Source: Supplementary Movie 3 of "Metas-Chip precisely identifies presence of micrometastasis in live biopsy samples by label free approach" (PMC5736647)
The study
The authors build a microchip for testing live, unprocessed breast tumour and lymph node samples for metastatic cells. Single human umbilical vein endothelial cells (HUVECs) are placed on small gold electrodes as sensing "traps". Cancer cell lines or patient samples are added in culture medium, and the cells are followed by time-lapse microscopy alongside the electrical signal, which depends on how much of the electrode the HUVEC covers.

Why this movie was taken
It is part of the description of how metastatic cells behave when they can contact either HUVECs or the bare surface of the chip. It is a single panel of transmitted-light time-lapse imaging. No fluorescent marker is described for it, and the red-orange tint covers the whole frame and is not explained. It is not stated whether the cancer cells are a cell line or from a patient, and individual cells are not labelled by type in the first frame. A printed bar runs from 0 to 3.5 h with a moving red marker; the last usable frame is at about 2.4 h. A text label is added in later frames. No scale bar.

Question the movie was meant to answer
Where do the cancer cells settle, and what, if anything, happens to the cells they contact over time?

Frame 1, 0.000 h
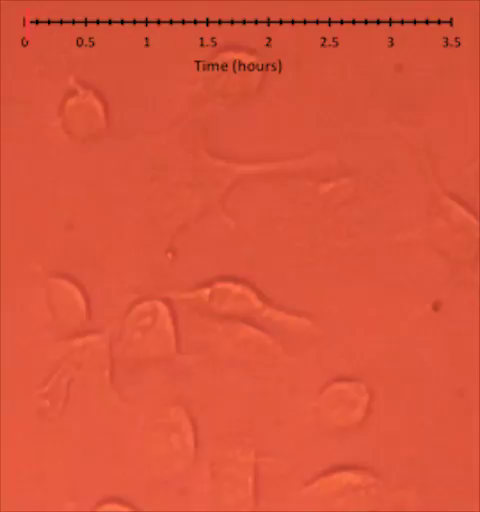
This culture puts two adherent cell types on one chip: endothelial cells (HUVECs), which normally line vessels as thin, flat sheets, and cancer cells that can settle either on them or on bare substrate. HUVECs hold their spread shape through integrin adhesions, actomyosin tension and, where they meet, VE-cadherin junctions. In other work, metastatic cells attach to endothelium through selectins and integrins, then cross it by making neighbouring cells part or retract. The experiment asks which surface the cancer cells choose, and whether a touched HUVEC keeps its footprint, since lost coverage would change the electrode signal.

At the start the cells are sparse and already attached to differing degrees, with no closed monolayer. Several are compact and rounded, as weakly spread or recently settled cells would be. A spindle-shaped cell has a thick central body, probably over its nucleus, and two tapering processes; one reaches a dome-shaped neighbour, so these two are touching or nearly so. Other cells are so thin that only curved edges and long, branched extensions show in transmitted light. The flattest are plausibly HUVECs and the rounder or spindle cells cancer cells, but shape alone cannot settle identity, and a single frame cannot show whether contact has any effect.

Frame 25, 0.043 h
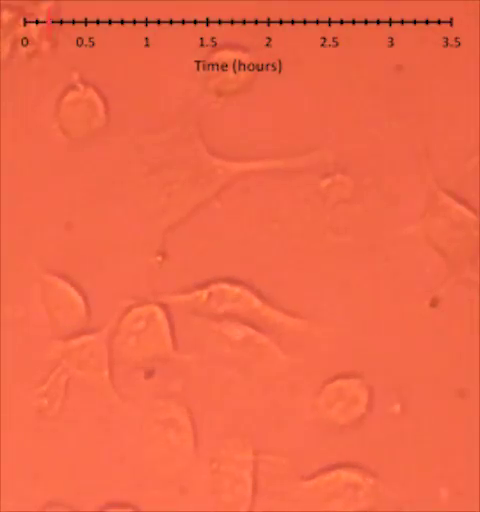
The adherent cells are reworking their edges while staying attached, as cells do when actin-driven protrusion and myosin-driven retraction compete at each margin. By the movie's clock about 0.2 h has passed. The thin branched cell changes most: the short side branch on its long process shrinks to a tiny nub, and the notched edge straightens into one taut process whose tip stays in about the same place. That pattern suggests local retraction under tension around a held attachment, rather than whole-cell detachment. A faint thread can now be followed from below that tip toward the spot where the spindle cell meets its dome-shaped neighbour, so the branched cell probably reaches this contact too. The small body beside its other arm becomes rounder, whether by contraction or by an unattached cell settling there.

The spindle cell's central bulge stays as thick as before, and the cell remains in contact or nearly so with the dome-shaped neighbour. That neighbour keeps its outline, so contact has had no clear effect yet. A lumpy mass, first blurred and then sharper, arrives at the field's edge, probably suspended cells or an aggregate settling. The brighter final image makes thin sheets easier to see, so their apparent spreading is uncertain.

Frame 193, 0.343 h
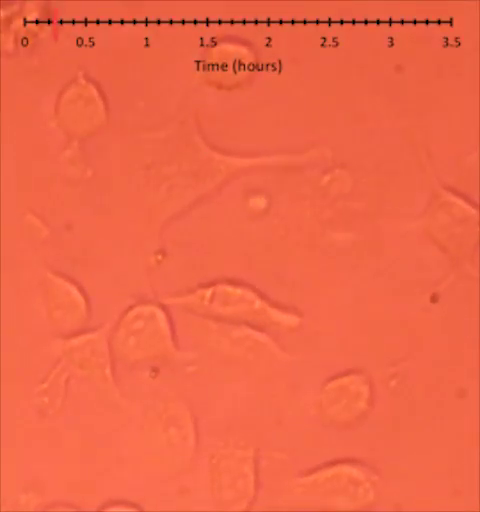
The spindle cell is pulling in its free end while keeping hold of its neighbour: the process pointing away from the dome-shaped cell goes from a fine taper to a shorter, blunt tip, and the process at the contact stays thin and in place. This asymmetry fits weak adhesions releasing under myosin tension at the free end while the contact end, or the substrate beside it, stays anchored. The cell body stays thick with sharp ridges, and the fine thread from the branched cell's process to the same contact is now clearer.

The authors' label now places a HUVEC at this contact. The arrow ends where the two cells meet, so the dome-shaped cell is the likelier HUVEC, but the spindle cell is not excluded. The dome keeps its outline, showing no retraction yet; the clock advances only about 0.05 h, too little to judge invasion.

A small blurred round body appears beside the thin branched cell, probably a suspended cell or debris above the surface.

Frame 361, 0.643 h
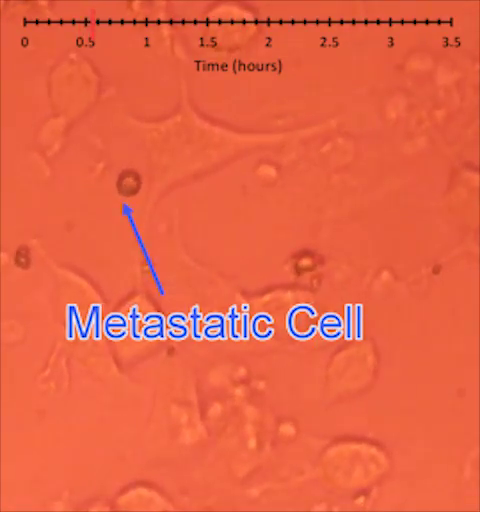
Suspended cells are now landing among the HUVECs. A small, dark, refractile sphere comes into focus next to or over the thin margin of the branched cell at about 0.4 h on the clock and stays there; the authors label it a metastatic cell. Its round shape fits early adhesion, before actin-driven spreading, but whether it touches membrane or bare chip is unresolved. This makes my earlier idea that the spindle cell was a cancer cell unlikely: it and the other spread cells are more plausibly HUVECs.

A dark cluster has also lodged at the spindle cell's free end, slightly earlier. The spindle cell then lets go of the dome-shaped neighbour: its linking process is lost and its body gathers under the cluster, while the dome turns angular. A new curved margin in the gap toward the branched cell is probably a thin lamella of a flatter cell that had lain beside the spindle. On the dome's other side, its neighbour draws out a tapering process toward a newly settled dark pair. Remodelling began before the cluster landed, so contact need not be the cause. The branched cell sharpens its corners but keeps its footprint. Clumps of round bodies nearby could be aggregates or dying cells.

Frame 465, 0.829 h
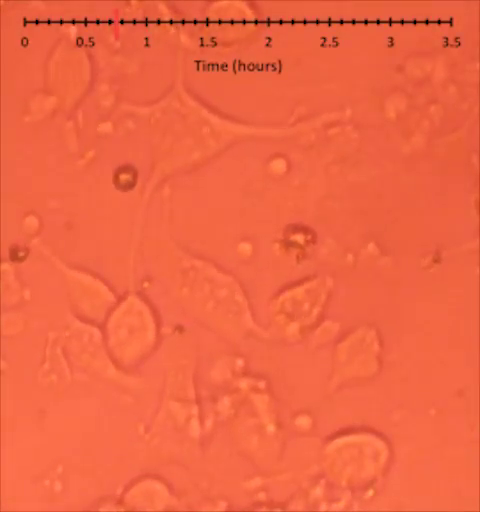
The HUVECs are pulling their margins in at several places, and not where the labelled metastatic cell sits. Over about 0.2 h on the clock that cell stays round and in place beside the branched HUVEC, which keeps its broad body and taut processes; one runs as a thin strand down to the top of the dome-shaped cell. Early adhesion without spreading or invasion still fits.

The cell beneath the dark cluster draws its wide ridge into a compact, granular body, separated by a gap from a flatter granular cell, while the cluster shifts slightly away from it. Actomyosin contraction with loss of edge adhesions probably drives this, but contact remains unproven as the cause. The dome-shaped cell is now lozenge-shaped with steeper edges, and another HUVEC-like cell nearby turns from oval to ragged, so contraction is not confined to cells touched by visible arrivals. Two more pale round bodies also appear, one sharpening as it settles in the gap.

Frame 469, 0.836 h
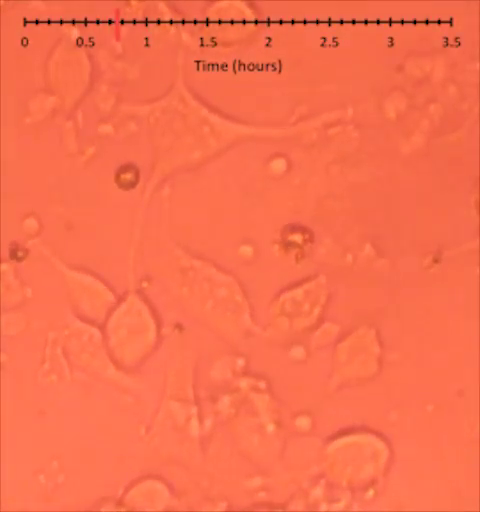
The HUVECs hold their shapes over this very short step, well under 0.05 h on the movie's clock, so the contraction described before is too slow to advance visibly here. The lozenge-shaped cell keeps its outline, its contacts with its neighbours and the thin strand running up to the branched cell, which suggests that adhesion and tension are balanced for now.

The faster changes are among the loosely held bodies. A pale round body appears in the gap below the compact granular cell, while a small lump at that cell's lower edge is no longer seen. It could have come off that edge or settled from the medium; the frames do not show its path. The labelled metastatic cell stays round and does not move measurably; any shift, like that of the dark cluster, is about a tenth of its diameter or less. How firmly it is held therefore cannot be judged from this step, and it shows no spreading or invasion yet.

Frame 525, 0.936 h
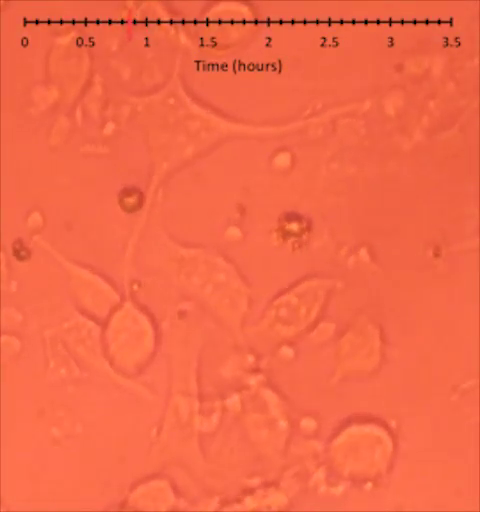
The labelled metastatic cell is still loosely held: it travels about one cell diameter down beside the branched HUVEC's descending process, toward the lozenge-shaped cell. Most of this happens in the last few minutes of a roughly 0.1 h step. The cell stays round with no visible protrusion, and the HUVECs do not move with it, so rolling, medium flow or a pull on a weak tether fits better than crawling. It now lies closer to the process, but contact is unproven and there is no invasion. The process itself looks thicker at its root and still reaches the lozenge-shaped cell, whose lower end is rounding.

The compact granular cell reverses its contraction, drawing out into a spindle with a new pointed tip, probably through renewed actin protrusion. Its earlier contraction was therefore not committed detachment or death, and the dark cluster shifts a little farther away. Elsewhere, a large domed cell rounds up into a nearly complete sphere with no labelled cell touching it, so HUVEC-like cells may also lose spreading independently of cancer-cell contact.

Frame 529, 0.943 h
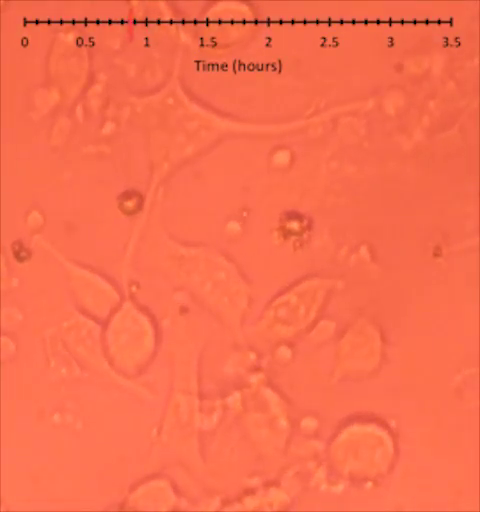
The HUVECs hold their shapes over this step, which barely moves the clock and is too short for visible cytoskeletal remodelling. The lozenge-shaped HUVEC keeps its tapered top, its border with the spindle neighbour and the thin process above it, so the tension pulling on these links is still matched by adhesion. The newly drawn-out spindle cell keeps its pointed tip, and the large rounded cell stays spherical without detaching or breaking up.

The labelled metastatic cell continues in the same direction, but by only about a tenth of its diameter, still round and with no visible protrusion. The dark cluster hardly moves and a pale round body nearby shifts slightly the opposite way, so a uniform drift of the field or medium does not explain it well. Local jostling on a weak tether is my guess. The cell has not yet reached the lozenge-shaped HUVEC, so this interval cannot test whether contact makes that cell retract.

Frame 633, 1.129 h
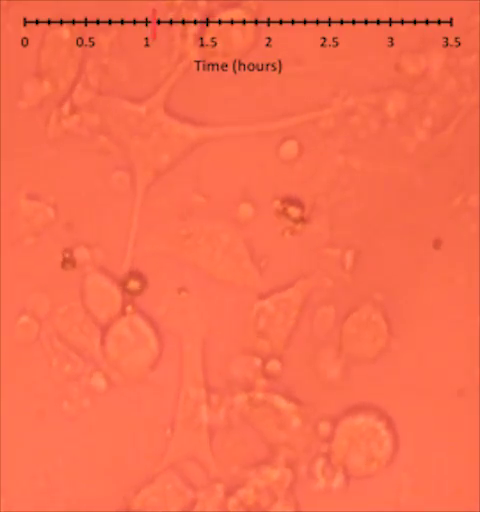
The labelled metastatic cell has reached the HUVEC contact, and the two HUVECs there are losing spread shape. Over about 0.2 h on the clock it moves roughly three diameters down onto and along the branched cell's process, slowing at the notch between the lozenge-shaped cell and its spindle-shaped neighbour. This sustained, directed path weakens my jostling idea: adhesion to the process, with a pull from a tether or moving membrane, is more likely. It stays round, without visible protrusion or invasion.

The spindle-shaped neighbour retracts its long free process and becomes oval, beginning when the metastatic cell is still up to about one diameter above its stopping place and finishing as it arrives. The pale body and small dark pair at its tip come along, so they are probably attached. The lozenge-shaped cell becomes nearly round and loses its tapered top, consistent with myosin tension overcoming weakened adhesions. Contact may have hastened this, but the lozenge's lower end was rounding beforehand and the neighbour's retraction began so close to the arrival that order alone cannot settle the cause. The spiky cell farther off also smooths into an oval without the labelled cell.

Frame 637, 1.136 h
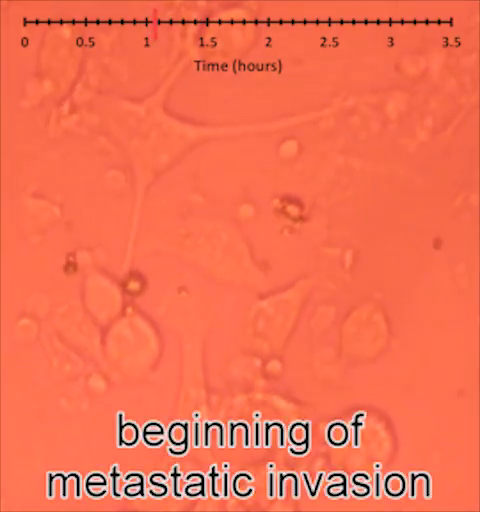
The labelled metastatic cell has come almost to a standstill at the notch between the two rounded HUVECs, at the lower end of the branched cell's process, and nothing else about the system visibly changes in a step that barely moves the clock. The authors mark this moment as the beginning of metastatic invasion, but that is their reading of the sequence. The cell is still a smooth sphere, with no protrusion entering or parting the HUVECs, so the frames support settling at the contact rather than invasion; so short a step cannot show how firmly it is held.

Both HUVECs keep the compact shapes they had already taken, and a small bead with a dark neck still lies between the metastatic cell and the rounder one. It is probably the bead that sat on the branched cell's strand here, or a remnant of that HUVEC's lost tapered top. The dark pair beyond the oval cell's far tip shifts slightly inward, which fits slow residual retraction of an attached tip. Whether contact drives further loss of coverage needs later frames.

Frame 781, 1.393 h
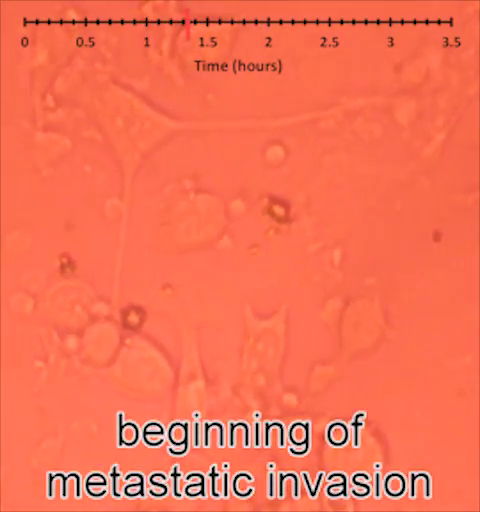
The labelled metastatic cell now moves with the HUVECs it touches, which argues for real adhesion, but it has not invaded. Over nearly 0.3 h on the clock it descends by a little over one diameter as the oval HUVEC also moves down and rounds. The pale body travels with that HUVEC while the dark pair stays behind, so my earlier idea that the pair was firmly attached was wrong or the link has broken. The lower HUVEC reverses its rounding and broadens into a slanted dome, probably through renewed protrusion, so contact has not forced steady loss of coverage. The metastatic cell remains nearly round at its upper edge, and the border between the two HUVECs stays closed.

Away from that contact, a thin HUVEC-like cell briefly reaches its angular neighbour, then snaps its tail back into a compact body, leaving small fragments. The branched HUVEC loses its upper arm at about the same time, while its descending process lengthens. Tension overcoming local adhesions probably explains both retractions.

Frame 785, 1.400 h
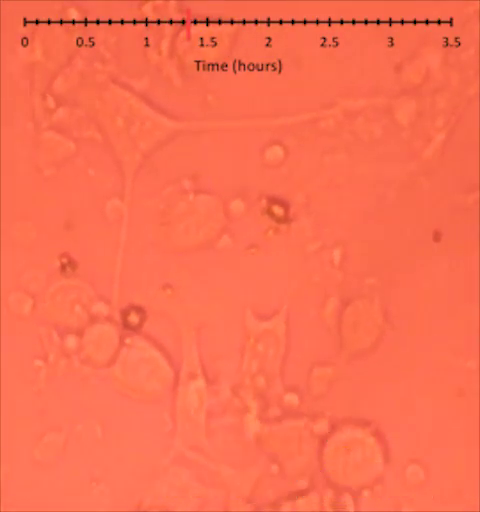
The cells hold their positions in this step, which barely moves the clock; the authors' text disappears and uncovers cells that were already there, so these are not new arrivals. The labelled metastatic cell stays round at the notch, against the upper edge of the slanted HUVEC. No protrusion enters that cell, and its border with the oval HUVEC remains closed, so adhesion without visible invasion is still the best reading.

The uncovered region shows that spreading varies between neighbours. A narrow HUVEC-like cell beside the slanted HUVEC keeps a tapered top and a long body, while the next cell holds a concave edge between two pointed corners, as contractile tension between anchored adhesions would produce. The large sphere is still intact, with no fragmentation or division. Having stayed round for nearly half an hour, it could be rounding for mitosis, an alternative to adhesion loss I had not considered; no chromosome plate is resolved to decide.

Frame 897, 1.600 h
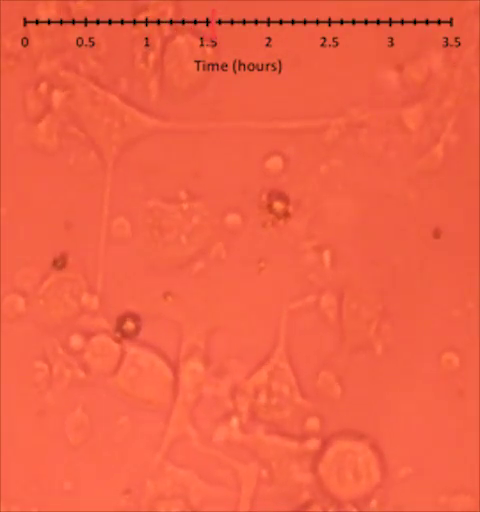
The HUVEC-like cells are remodelling most strongly away from the labelled metastatic cell, which stays attached without visible invasion. Over about 0.2 h on the clock it remains a sphere at the notch and shifts slightly with the two HUVECs, whose border stays closed. The branched cell's process sweeps farther sideways, opening a gap from the metastatic cell; its present hold is therefore on the HUVEC pair, not on that process as I suggested before.

The neighbouring concave-edged cell first gathers its two corners into one apex, then extends a thin process to a small body, giving a triangular shape. Actin protrusion at one end and tension along the sides probably explain this. The narrow cell beside the slanted HUVEC flares its upper margin and spreads into branches below.

Two oval cells with no contact to the labelled cell become granular and ragged, one gradually, the other late. This could be blebbing and death, or renewed flattening. The large sphere remains undivided, so mitosis is still unproven.

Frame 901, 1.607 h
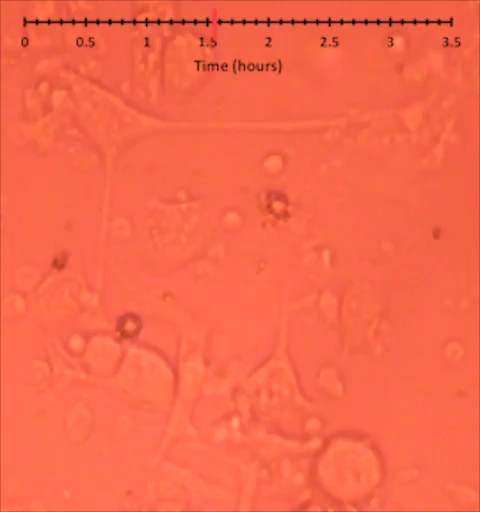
The HUVECs keep adjusting their free edges while the pair beneath the labelled metastatic cell holds steady. The narrow cell beside the slanted HUVEC loses the clear link to its lower side branch: a short pointed corner is left on its flank, and a separate-looking strip lies below. Tension pulling the branch in, or breaking a thin bridge, is the likeliest cause, though a slight focus change could hide a very thin sheet. On the far side of the oval HUVEC, a ragged margin keeps the fine spikes it already had, which could be protrusions or retraction fibres. An edge this steady does not look like a cell falling apart.

The metastatic cell remains a smooth sphere at the notch with its small bead, and the border between the two HUVECs stays closed, so there is still attachment without visible invasion. The large sphere is undivided. Small round bodies and dark bodies now show beside and below it, probably debris or settling cells, since the sphere's own outline remains intact.

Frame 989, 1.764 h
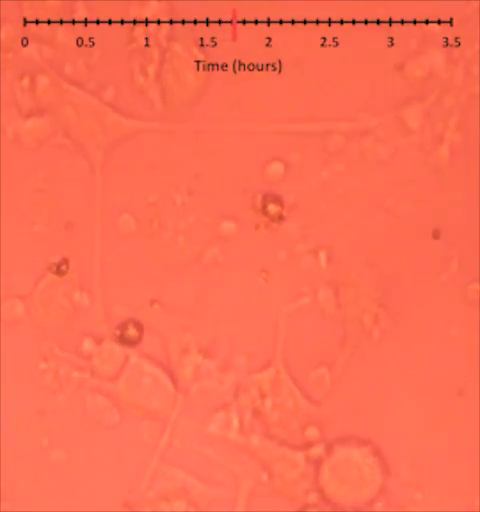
The slanted HUVEC under the labelled metastatic cell is changing shape by contraction and protrusion together. Its body becomes smaller and more angular, while a tapered process stands out more clearly beneath the oval HUVEC. The process ends in spikes, so some of what I called a separate ragged cell may be its branched tip. The oval HUVEC also shrinks slightly, but their border stays closed. The metastatic cell shifts down a little with them, still round and without visible invasion, so contact accompanies this remodelling without being shown to cause it.

The neighbouring narrow HUVEC draws its lower body into a thin, taut strand as its upper part broadens, probably by tension redistributing it between anchored ends. Below the pair, a pale oval cell gradually slides toward the slanted HUVEC. Farther away, a curved margin appears beside the triangular cell, plausibly a new thin lamella. The granular cell in the central gap fades to specks; flattening or disintegration could explain this, though contrast also drops. The large sphere remains undivided.

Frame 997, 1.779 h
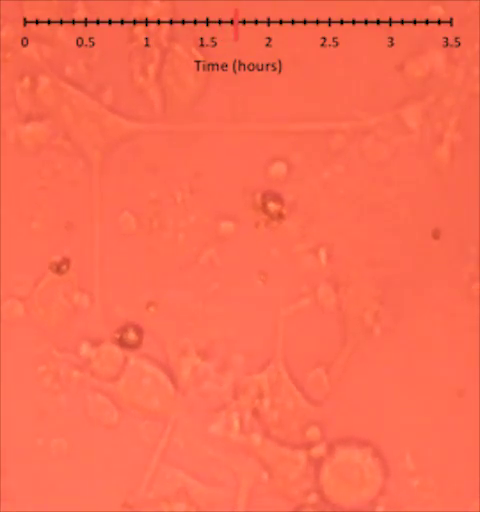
The narrow HUVEC is losing the visible link between its broad upper part and the taut strand below. Late in this very short step, about 0.02 h on the clock, the strand's top no longer reaches the corner of the slanted HUVEC and ends a little lower. Tension probably thinned or broke this bridge while the lower end stayed anchored. A flatter or slightly defocused bridge could also fade, so a true break is not certain.

The slanted HUVEC becomes smoother and more oval as its tapered process loses definition, which could be flattening or partial retraction. This shows that the angular contraction did not simply continue. The labelled metastatic cell shifts slightly down with the HUVEC pair, still a smooth sphere against their closed border, again supporting adhesion without visible invasion. The curved margin beside the triangular cell persists, making a real thin lamella more likely. The large sphere remains undivided.

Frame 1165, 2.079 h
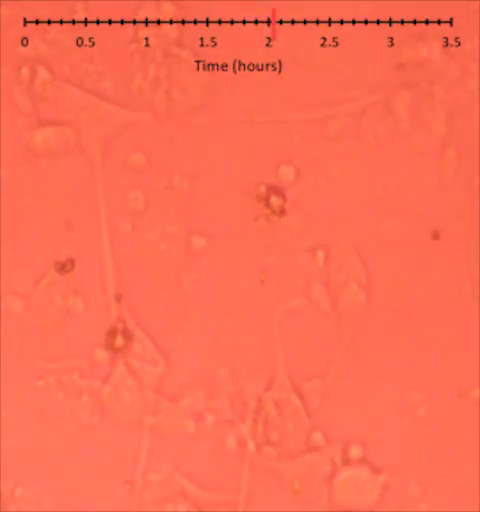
The labelled metastatic cell has become a junction in the HUVEC network and shows its first clear shape change. Over about 0.3 h on the clock, a thin concave sheet appears between it and the triangular cell, then rapidly draws back into a narrow leaf-shaped flap beside it, probably as tension overcomes adhesion at the far end. Meanwhile the branched cell's process swings back and attaches at or beside the metastatic cell, reversing the separation I described.

As that link forms, the oval HUVEC loses its round outline, the border between the pair opens or becomes unresolved, and two taut edges spread below the metastatic cell, whose smooth rim turns ragged and spiky. This fits active insertion better than anything earlier, but HUVECs pulling on an adherent cell could do the same, and no penetration is resolved.

Away from this contact, the large sphere abruptly shrinks and becomes lobed without clearly dividing, making bleb collapse or respreading likelier than mitosis.

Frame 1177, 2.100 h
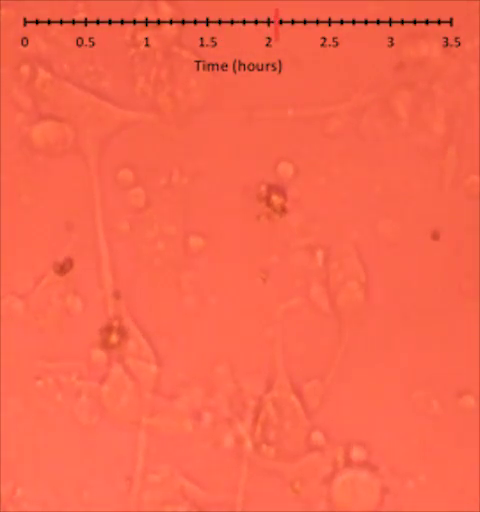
The labelled metastatic cell is being carried by the HUVEC network rather than crossing it. Over only about 0.02 h on the clock it shifts sideways and slightly up by roughly a fifth of its diameter. The branched cell's process and the small bead on it shift the same way, while the dark cluster and an isolated speck stay put. That shared movement supports a real mechanical link and makes simple field drift unlikely. Tension in the HUVEC process probably pulls the cell along.

Its rim remains spiky, so the earlier shape change persists, but no part of it can be seen passing through or beneath a HUVEC. The flap beside it changes most: its rounded end tightens into a sharper corner with a ridge running back toward the metastatic cell, as expected if contractile tension gathers a thin sheet around a remaining attachment. The HUVEC below keeps its pointed top and taut sides.

In the central gap, a pale round body moves toward its neighbour, consistent with loose attachment.

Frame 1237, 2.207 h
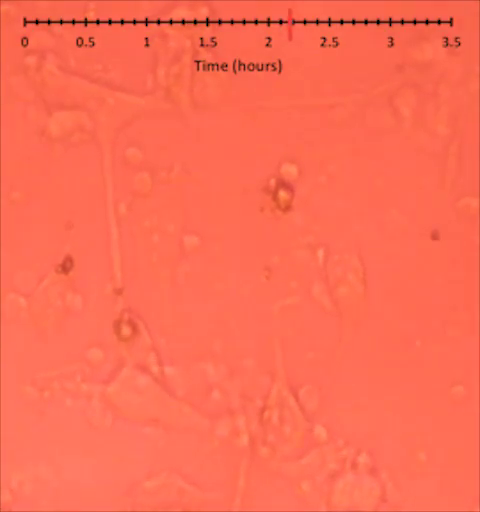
The HUVECs are carrying the labelled metastatic cell clear of the pair it had settled on, which weakens the case for insertion. Over about 0.1 h it shifts steadily sideways and slightly upward by roughly half its diameter, leaving a gap above the lower HUVEC. Its spiky rim becomes smoother and pear-shaped, so those spikes were transient. The flap narrows into a curved strand running from beside the metastatic cell to the lower HUVEC, probably gathered by tension. The dark cluster drifts a little the same way, but the triangular cell stays put, so this is not uniform field movement.

Late in the interval, the lower HUVEC broadens into a wedge with a long taut margin toward the triangular cell, as the vertical strand below it disappears. Protrusion along one side with release of the old anchor would explain this, and it shows coverage being redistributed despite contact. The large sphere, smooth again at 2.100 h, becomes knobbly, which fits dynamic blebbing. The triangular cell's side process fades, though falling contrast may contribute.

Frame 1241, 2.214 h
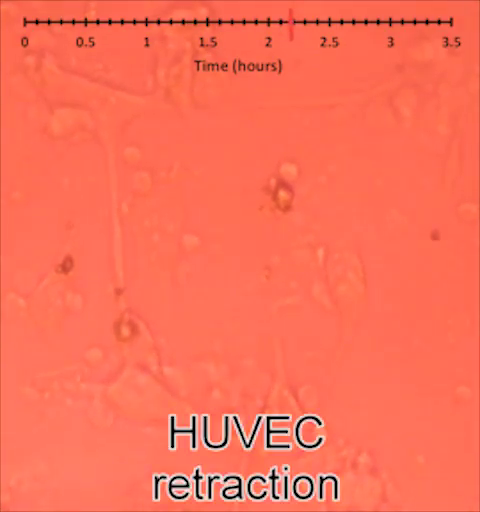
The HUVECs around the labelled metastatic cell hold their new arrangement in this step, which barely moves the clock. The metastatic cell stays pear-shaped between the branched cell's process and the curved strand, still clear of the lower HUVEC's pointed top, with no visible entry into either cell. Tension and adhesion appear balanced for the moment.

The authors now name this stage HUVEC retraction. That fits the earlier narrowing of the flap into a strand and the gap that opened above the lower HUVEC, but that cell had also just broadened into a wedge, so net loss of coverage is not shown. The text hides the wedge's lower margin, much of the triangular cell and most of the large sphere.

The branched HUVEC, farther up, shows a sharper corner along its ridge, and its long thin far margin fades. Local retraction there is possible, but contrast has dropped too, so I would not yet call it.

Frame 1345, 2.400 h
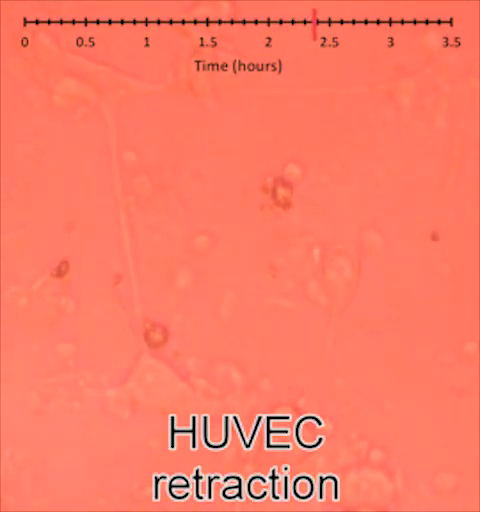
The HUVEC network keeps dragging the labelled metastatic cell sideways, and clear retraction now appears in a HUVEC it does not visibly touch. Over about 0.2 h the metastatic cell travels a little more than one diameter while the branched cell's process swings with it into a slanted, taut line. It goes from pear-shaped back to a round body, so the frames support passive carriage by tension better than invasion. The bead on the process stays behind on a fine thread, probably a retraction fibre or membrane tether, so its attachment there was weaker than I thought.

The curved strand shortens and disappears early. The lower HUVEC then sharpens into a steep triangle whose apex follows the metastatic cell and comes to lie at its underside, narrowing the gap I described. The triangular cell loses its upright process midway and leaves low, rounded lumps, probably as contraction outpaces adhesion. The branched cell's far margin is visible again and straight, so I would drop retraction there.

